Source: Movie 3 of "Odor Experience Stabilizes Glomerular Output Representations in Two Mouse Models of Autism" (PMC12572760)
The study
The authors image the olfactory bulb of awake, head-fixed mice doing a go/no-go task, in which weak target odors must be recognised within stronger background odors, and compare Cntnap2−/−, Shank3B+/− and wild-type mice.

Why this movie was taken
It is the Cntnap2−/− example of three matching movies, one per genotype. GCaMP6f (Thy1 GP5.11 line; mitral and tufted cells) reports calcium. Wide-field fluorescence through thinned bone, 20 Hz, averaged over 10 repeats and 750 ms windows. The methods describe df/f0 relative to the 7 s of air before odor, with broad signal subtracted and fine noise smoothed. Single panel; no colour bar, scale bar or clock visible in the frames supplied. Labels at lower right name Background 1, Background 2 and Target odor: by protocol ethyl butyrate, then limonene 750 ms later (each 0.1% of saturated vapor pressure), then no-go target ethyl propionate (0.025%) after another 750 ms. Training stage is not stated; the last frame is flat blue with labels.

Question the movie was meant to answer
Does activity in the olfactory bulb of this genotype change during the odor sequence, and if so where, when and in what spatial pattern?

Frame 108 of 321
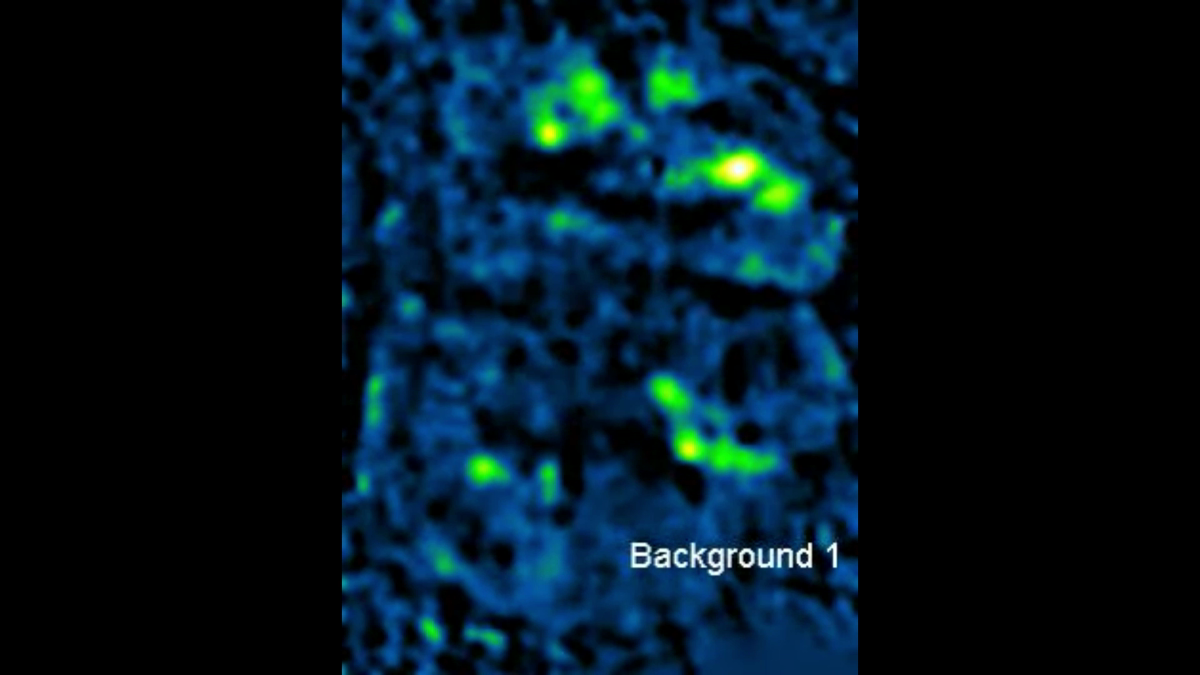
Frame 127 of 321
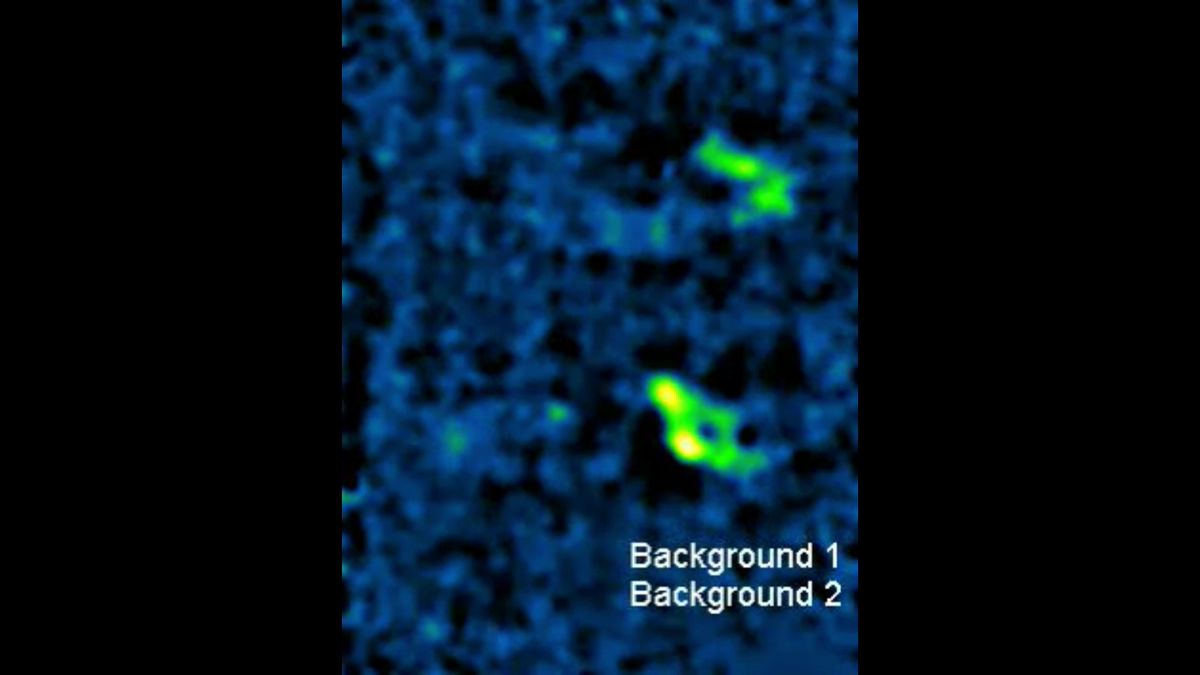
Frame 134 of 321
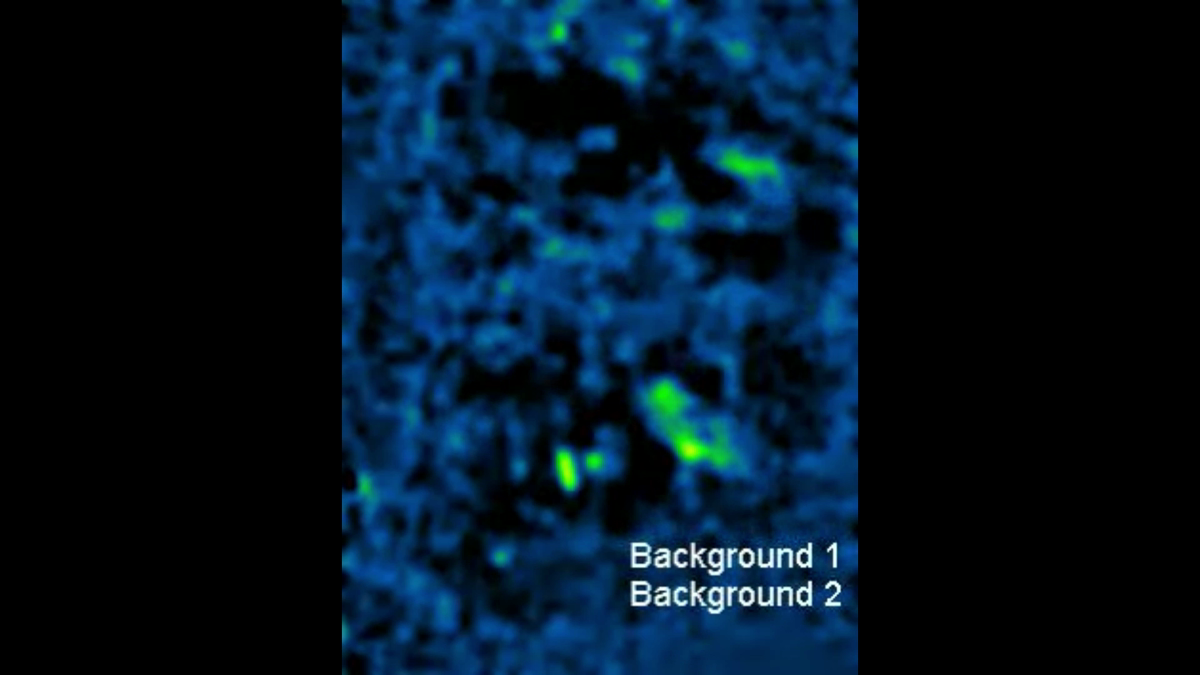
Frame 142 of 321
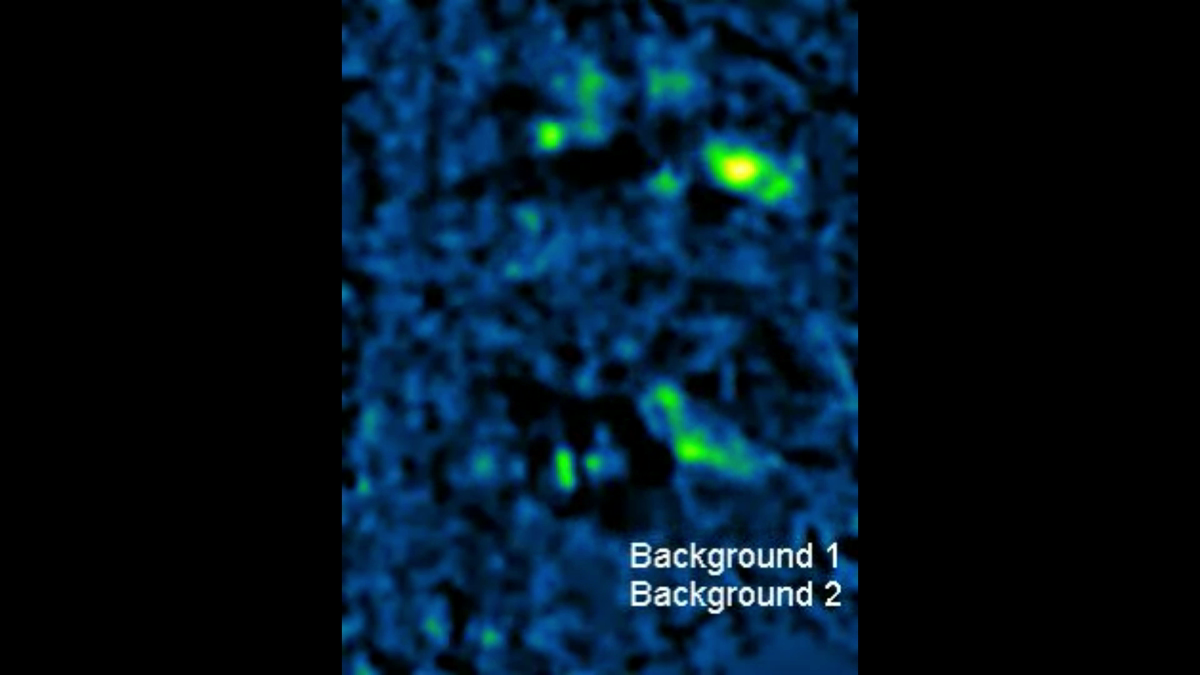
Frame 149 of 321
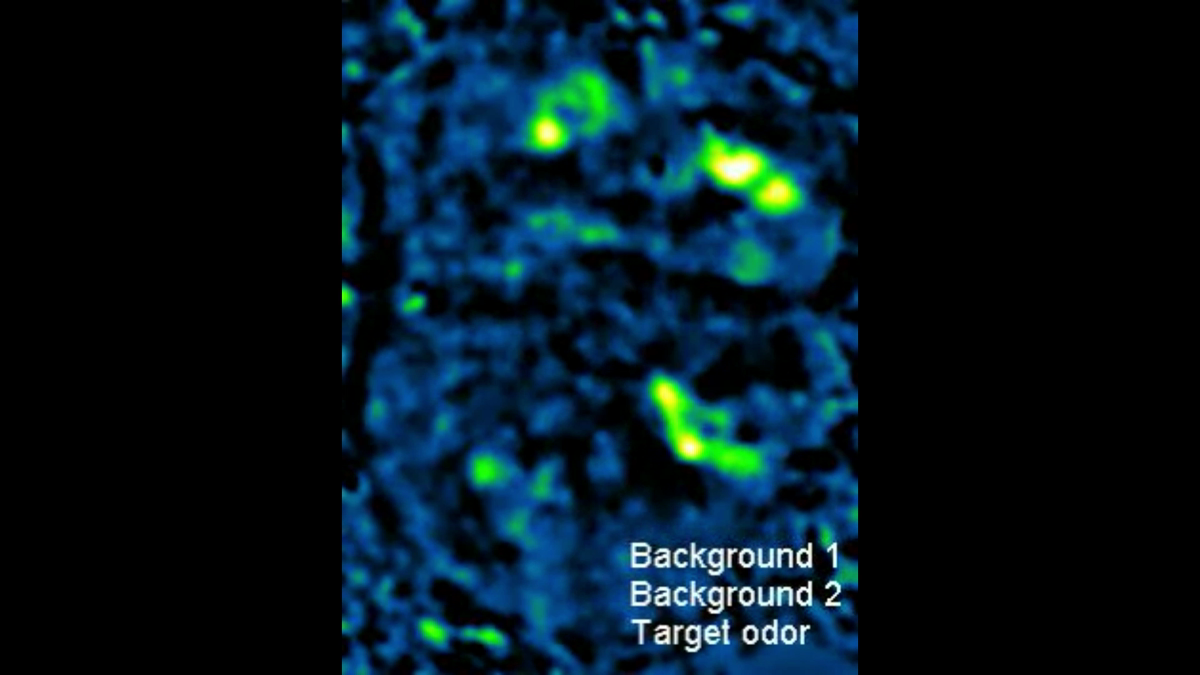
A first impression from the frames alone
Within-bulb dominance shifts in the same direction on both sides between the background and target periods. SEEN: At 108-112 and 149-152 the compact spot is brighter than the hollow, broken patch, while in the lower half A is clear and B is absent or faint. After the target label the balance changes. At 192 and 228 B is present with little or no A, and at 240 and 272 B is brighter than A. In the upper half the patch is solid and the compact spot is relatively weaker than at 149-152. ESTABLISHED: Matching receptor maps in the two bulbs should change together if odor input changes. INFERENCE: Earlier notes looked for new target-only foci and found none. A change in weighting among shared glomeruli could carry target information instead. Limonene, slow adaptation, changed sniffing and time since odor onset are equally open. The switch has no sharp onset at the target label, and B is already faint at about 149-152.

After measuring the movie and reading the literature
Target smell shifts balance among shared bulb spots
Soon after the target odor should reach the nose, the balance among already active spots changes in both olfactory bulbs of one Cntnap2-mutant mouse and one normal mouse, but not at that time in the Shank3B mouse, and the small spots first flagged are only weak evidence for it.

The first reader thought two matched pairs of small spots changed balance between background and target, with no sharp onset. One of the two pairs fails. In the upper bulb the compact spot fades and the patch does not strengthen; the change is not significant, and the patch rises and falls even before odor. In the lower bulb A weakens and B gains slightly near frame 175, but 28% of arbitrary weak pairs change as much.

The large bright spots are better evidence. In both mutant bulbs the spot farther from the midline rises and its nearer neighbour falls. I had picked these after seeing the change map, so I chose again using only the background period. The two strongest spots per bulb were the same, and stepped at frames 172 and 183.

Timing matters because odor takes time to act. The first odor is labelled at 85, and most spots respond at about 100-108. The target, labelled at 149, should act near 164-172. A test using no chosen spots finds the greatest pattern change at 177 in the lower mutant bulb, 170 in both wild-type bulbs, and 192 in the upper mutant bulb. The apparent lack of an onset is thus mostly delay.

Several results limit this. Shank3B changes at 153 and 232, not at the target time. The blind pair rule fails in both wild-type bulbs, and some wild-type steps fall nearer limonene. The pattern test is blurred over tens of frames. Mirror symmetry is strong (0.78), but some comparisons within one period are symmetric too. The paper's own Cntnap2 mean trace peaks at the target label, too soon for the target, and expert mice sniff faster in the target period.

The ordinary reading is likeliest, at about 0.65 for these two mice: a weak ester adds drive to glomeruli already occupied by a related ester, while other responses sag. The paper plots single glomeruli brightening at this delay for the same odors and one-bulb snapshots. Shared glomeruli, mixtures without new glomeruli, history dependence and left-right consistency are published. What I did not find described is neighbours rising and falling together in both bulbs at target arrival.

Seen: the timing and the spots. Untested: whether target, limonene, adaptation or sniffing causes it. With one filtered, averaged mouse per genotype, nothing is claimed about genotype. Single raw trials with ethyl butyrate alone would decide.

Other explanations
1. Slow adaptation or time since onset alone. For: C, M2, L1, WT U5 and V0 sag; WT losses are gradual. Against: abrupt change with gains in M, L2, WT U, V3; steps fit better than ramps. Alone 0.12; contributing to losses 0.7.
2. Delayed limonene. For: 4 of 14 clear WT steps and 6 of 9 Shank3B steps lie in 132-150. Against: 0 of 5 in the mutant; its shift follows the limonene label by 1.3-1.5 s. Main cause of the mutant shift 0.08.
3. Breathing or field-wide fluctuation. For: P, C, U2, M correlate 0.83-0.97 before odor; Fig. 6B; excitation was tuned to see respiration. Sniff rate rises in the target period in experts (p=3.05e-4) but not naive mice (p=0.86) (Ext. Fig. 6-2), and this movie's training stage is unstated. Against: WT has little rhythm and a similar time of change. P/C 0.65; large spots 0.12.
4. Brain motion. Gains point away from the midline, opposite in the two bulbs; most peaks in main move under ~7 px between epochs. 0.03.
5. High-pass surround. Could deepen dips beside a rising spot; expected small from σ 199 v 39 µm (inference, not simulated). 0.1.
6. Chance pair selection. A/B 0.45 (28%); WT hand-chosen pairs also partly selected, hence the unselected test.
7. Licking. Fig. 1 averages correct rejections. 0.03.

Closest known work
Nearest: PMC12572760 (source; passages and figures opened). Same odors, mice and delay; plots target-period rises in single glomeruli. Left over: the simultaneous fall of neighbours and the match between bulbs.
PMC9925783 (same lab, passages opened): 47.8% of target glomeruli also respond to individual contextual backgrounds; mixtures sublinear. Mainly intrinsic imaging, not this time course.
PMC3243692 (passages opened): mixtures recruit no new glomeruli; 83.7% hypoadditive. Anesthetized, simultaneous onset.
PMC5719977 (passages opened): mitral cells adapt to background and target responses depend on history. Single cells, 40 s backgrounds.
PMC9352350 (passages opened): patterns consistent across eight left and right bulbs. Sensory input, single odorants.
PMC4585128, PMC5951802 (abstracts only): glomerular habituation.

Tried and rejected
P/C shift (p=0.35). A/B as exceptional (28% of weak pairs match it). WT small-spot match (wrong times, upper bulb flat). Blind top-two pair rule in WT (0 of 2 bulbs). Shank3B repeat (0 of 2 bulbs at the target time). Mirror correlation as target-specific evidence: whole-field only 0.24 in main, and null splits also pass in WT and once in main. 'Farther from the midline gains' as a general rule (V3-V0 contradicts it).

